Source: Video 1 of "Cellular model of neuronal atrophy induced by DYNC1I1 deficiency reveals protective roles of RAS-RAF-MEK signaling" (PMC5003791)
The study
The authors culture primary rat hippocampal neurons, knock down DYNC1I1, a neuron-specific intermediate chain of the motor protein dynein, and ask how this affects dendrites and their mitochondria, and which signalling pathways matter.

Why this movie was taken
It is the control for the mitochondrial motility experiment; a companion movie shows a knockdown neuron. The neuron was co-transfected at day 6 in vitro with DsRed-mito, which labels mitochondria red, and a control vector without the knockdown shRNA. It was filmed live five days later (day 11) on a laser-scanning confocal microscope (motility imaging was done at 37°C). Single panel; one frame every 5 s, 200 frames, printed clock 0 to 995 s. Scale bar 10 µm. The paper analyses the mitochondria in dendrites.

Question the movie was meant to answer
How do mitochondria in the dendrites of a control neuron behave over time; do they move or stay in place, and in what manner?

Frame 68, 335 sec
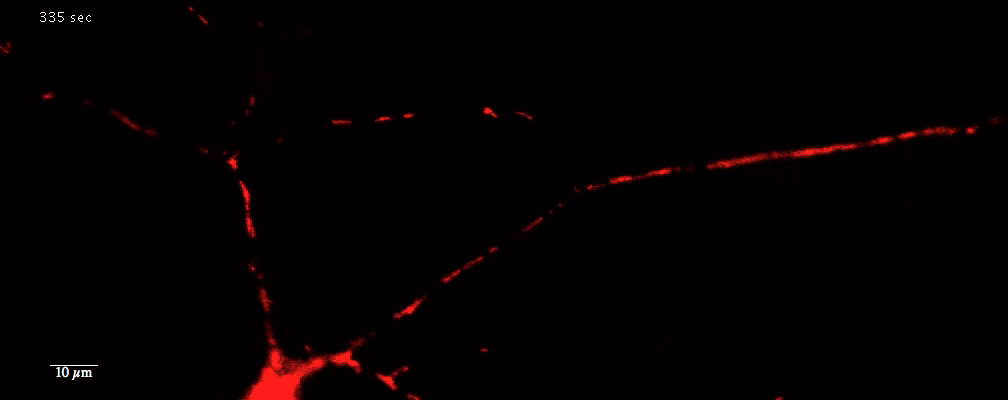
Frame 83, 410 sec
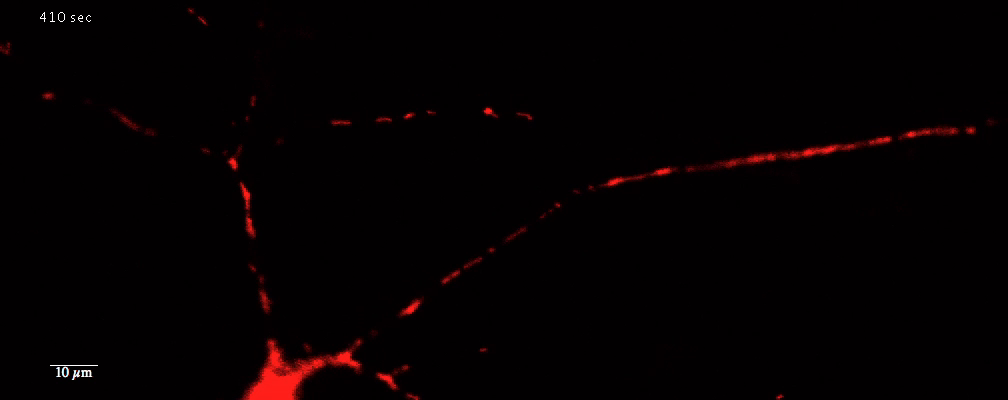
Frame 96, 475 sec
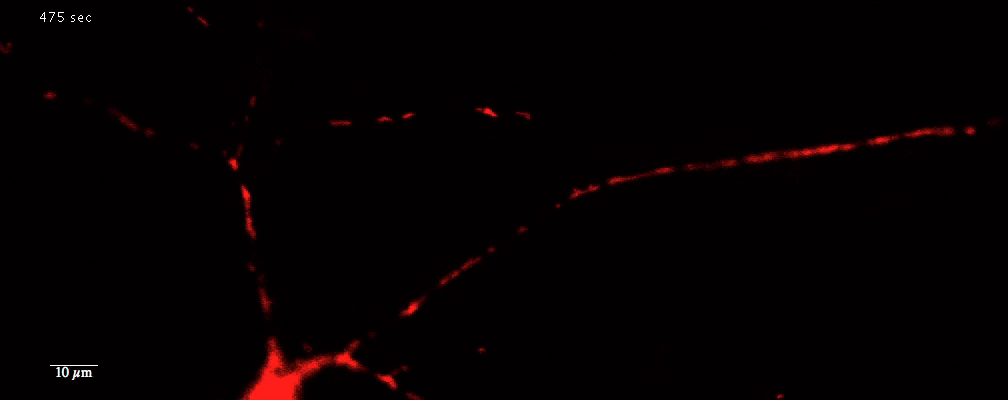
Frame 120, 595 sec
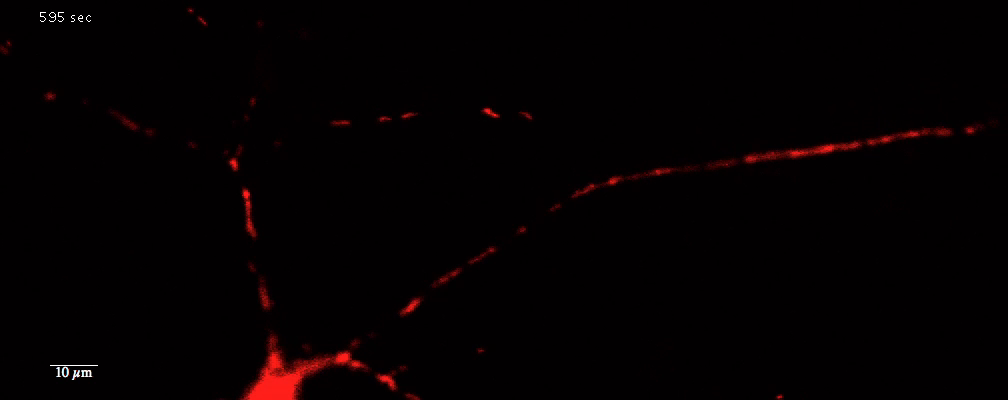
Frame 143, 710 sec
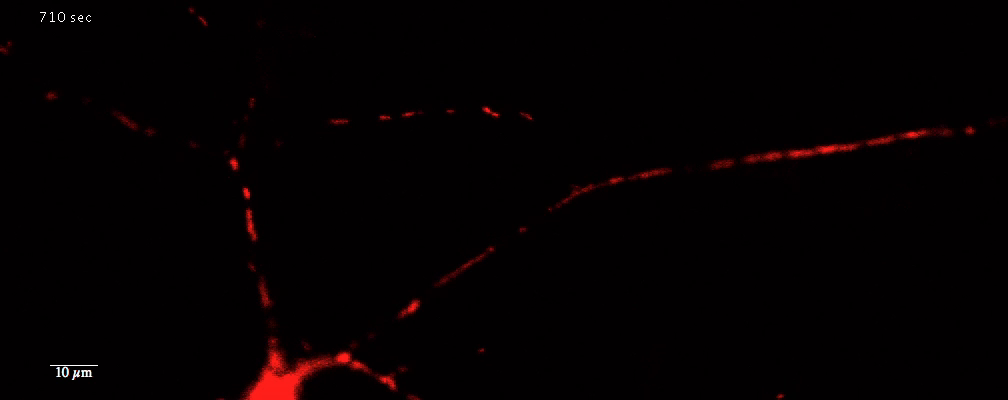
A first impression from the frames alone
A resident mitochondrion repeatedly sends out a thin soma-ward tail that then detaches. Seen: an inward tail appears around 315 to 335 s and a piece runs soma-ward by 400 s. A second, longer and dimmer tail grows from about 835 s, nearly links the parent to the small pieces near the soma at 905 to 935 s, then breaks into small pieces by 965 to 995 s. The parent hardly moves. Established: motors can pull thin tubules from mitochondria (dynamic tubulation, nanotunnels), and fission can release them. Inference: this resident may act as a recurring source of small mobile mitochondria, with anchoring at one end and a motor at the other. The same polarity both times makes it more interesting than a single separation. Weakly labelled neighbours sliding out from under it would look similar.

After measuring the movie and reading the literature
Mitochondria pass through and leave a dendritic cluster
A bright, still mitochondrion near the cell body seems to shed two pieces toward the cell body, but the first leaves soon after moving mitochondria arrive and takes away about as much signal as they added, and for the second this movie cannot tell a pulled-out tail from a neighbour sliding out.

Mitochondria in dendrites mix long-lived residents with small mobile ones. The first reader proposed that one resident near the soma repeatedly spins off small mitochondria through thin pulled tails. What the claim needs most, proof that tail and parent share a membrane and that a motor pulls, cannot be obtained from one matrix label at 5 s. Both episodes (2 of 2) are present without drift or repeated frames, but they differ.

In the first, a bump on the soma-ward side at frames 63-69 pinches off and a compact piece runs soma-ward at about 0.15 µm/s. The kymograph shows what preceded it: around frame 47 one mobile piece reached the resident from the distal side and another from the soma side, while a dim piece left. Bleach-corrected resident signal rose from 29,934 to 34,413, then returned to 30,496 after the release. This up-then-down pattern scores 3,964; nothing else in that trace exceeds 484, though a busy stretch further out reaches 2,378. So the resident gave up roughly what it had gained and was not a net source. The bookkeeping is loose: the released piece measured 1,200-2,700, less than the loss, and early saturation makes the resident's signal a lower bound. A paused passenger or a brief fusion-fission both fit.

The second episode, frames 165-200, lacks that signature: no arrival or rise precedes it. A dim extension advances at 0.036 µm/s and a gap opens behind it near frame 190. Its width, 1.4-1.7 µm, decides nothing, because small dim residents beside it are just as wide in the same frames and focus is drifting. Loss of parent signal is expected either way, and an unrelated dendrite fades too. The resident's shoulder suggests more than one body, and elsewhere in this dendrite a compact body opens into a rod and leaves soma-ward. I favour a neighbour sliding out, at only about 55%.

Polarity is not exclusive: the resident also extended distally and pulled back at frames 120-135. In the one knockdown dendrite examined no release was seen, but almost nothing moves there.

Fig. 5A appears to plot this dendrite but uses it to score stationary mitochondria. Resident-mobile fusion and fission is known in fly axons, and thin-tail fission in cell lines. What remains is one unresolved event. Photoactivating the resident alone, with a second membrane colour, would settle it.

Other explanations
1. Brief fusion then fission with the arriving mitochondria (a form of the traffic reading; about 35% for event 1). For: a pause of about 18 frames (90 s) and signal back to baseline; known in fly axons. Against: mixing cannot be seen; about one contact in 14 fused in cultured cortical neurons.
2. Tail drawn out of the parent, then fission (the reader's reading; about 10% for event 1, about 35% for event 2). For: a neck at frames 69-70; parent signal falls in both events; event 2 has no prior arrival. Against: in event 1 the fall only cancels a recent gain, so it is not a net source; a sliding-out neighbour would cause the same parent loss; thinness is not shown. The motor is untested.
3. Defocus or display effects (about 5% as the whole cause). For: widths rise, another dendrite also fades. Against: a steadily advancing front with a gap opening behind it. It probably contributes to width and apparent mass loss.
4. Drift or repeated frames: excluded in the main movie.

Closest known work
Nearest: PMC4705540 (passages opened): in fly axons 27 of 35 fusion/fission events were between stationary and moving mitochondria, including combined fusion-fission with size up then down. Same: up-then-down signature at a resident with a moving partner. Differs: fly axon, validated by bleaching recovery. Left as new for event 1: only the setting, a rat dendrite.
PMC10998583 (passages opened): tail-autotomy fission, 19.5% of tubulations in COS-7. Same: body, tail, detachment. Differs: cell lines, outer-membrane label, thin tubules resolved.
PMC7478960 (passages opened): KIF5B-driven tubulation, 80-350 nm tubules by super-resolution; no dendrite case in the passages read.
PMC4798454 (opened in full, an abstract): neuronal cycle in which fission typically follows fusion.
PMC8216566 (search result only): model of exchange between stationary and motile pools.

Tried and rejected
Tail width as evidence of a whole mitochondrion: I first counted it against a thin tube; a control with dim neighbours in the same frames went against that use, so it is withdrawn. Parent mass loss as a test of budding: not diagnostic, since a sliding-out neighbour gives the same loss and an unrelated dendrite fades 16-19%. A rigid rod sliding from the distal to the soma side: consistent, not proven. Lateral offset of the tail: path curvature gives similar offsets. Polarity as evidence: rejected, the distal side also extends. Drift and repeated frames: none in the main movie.

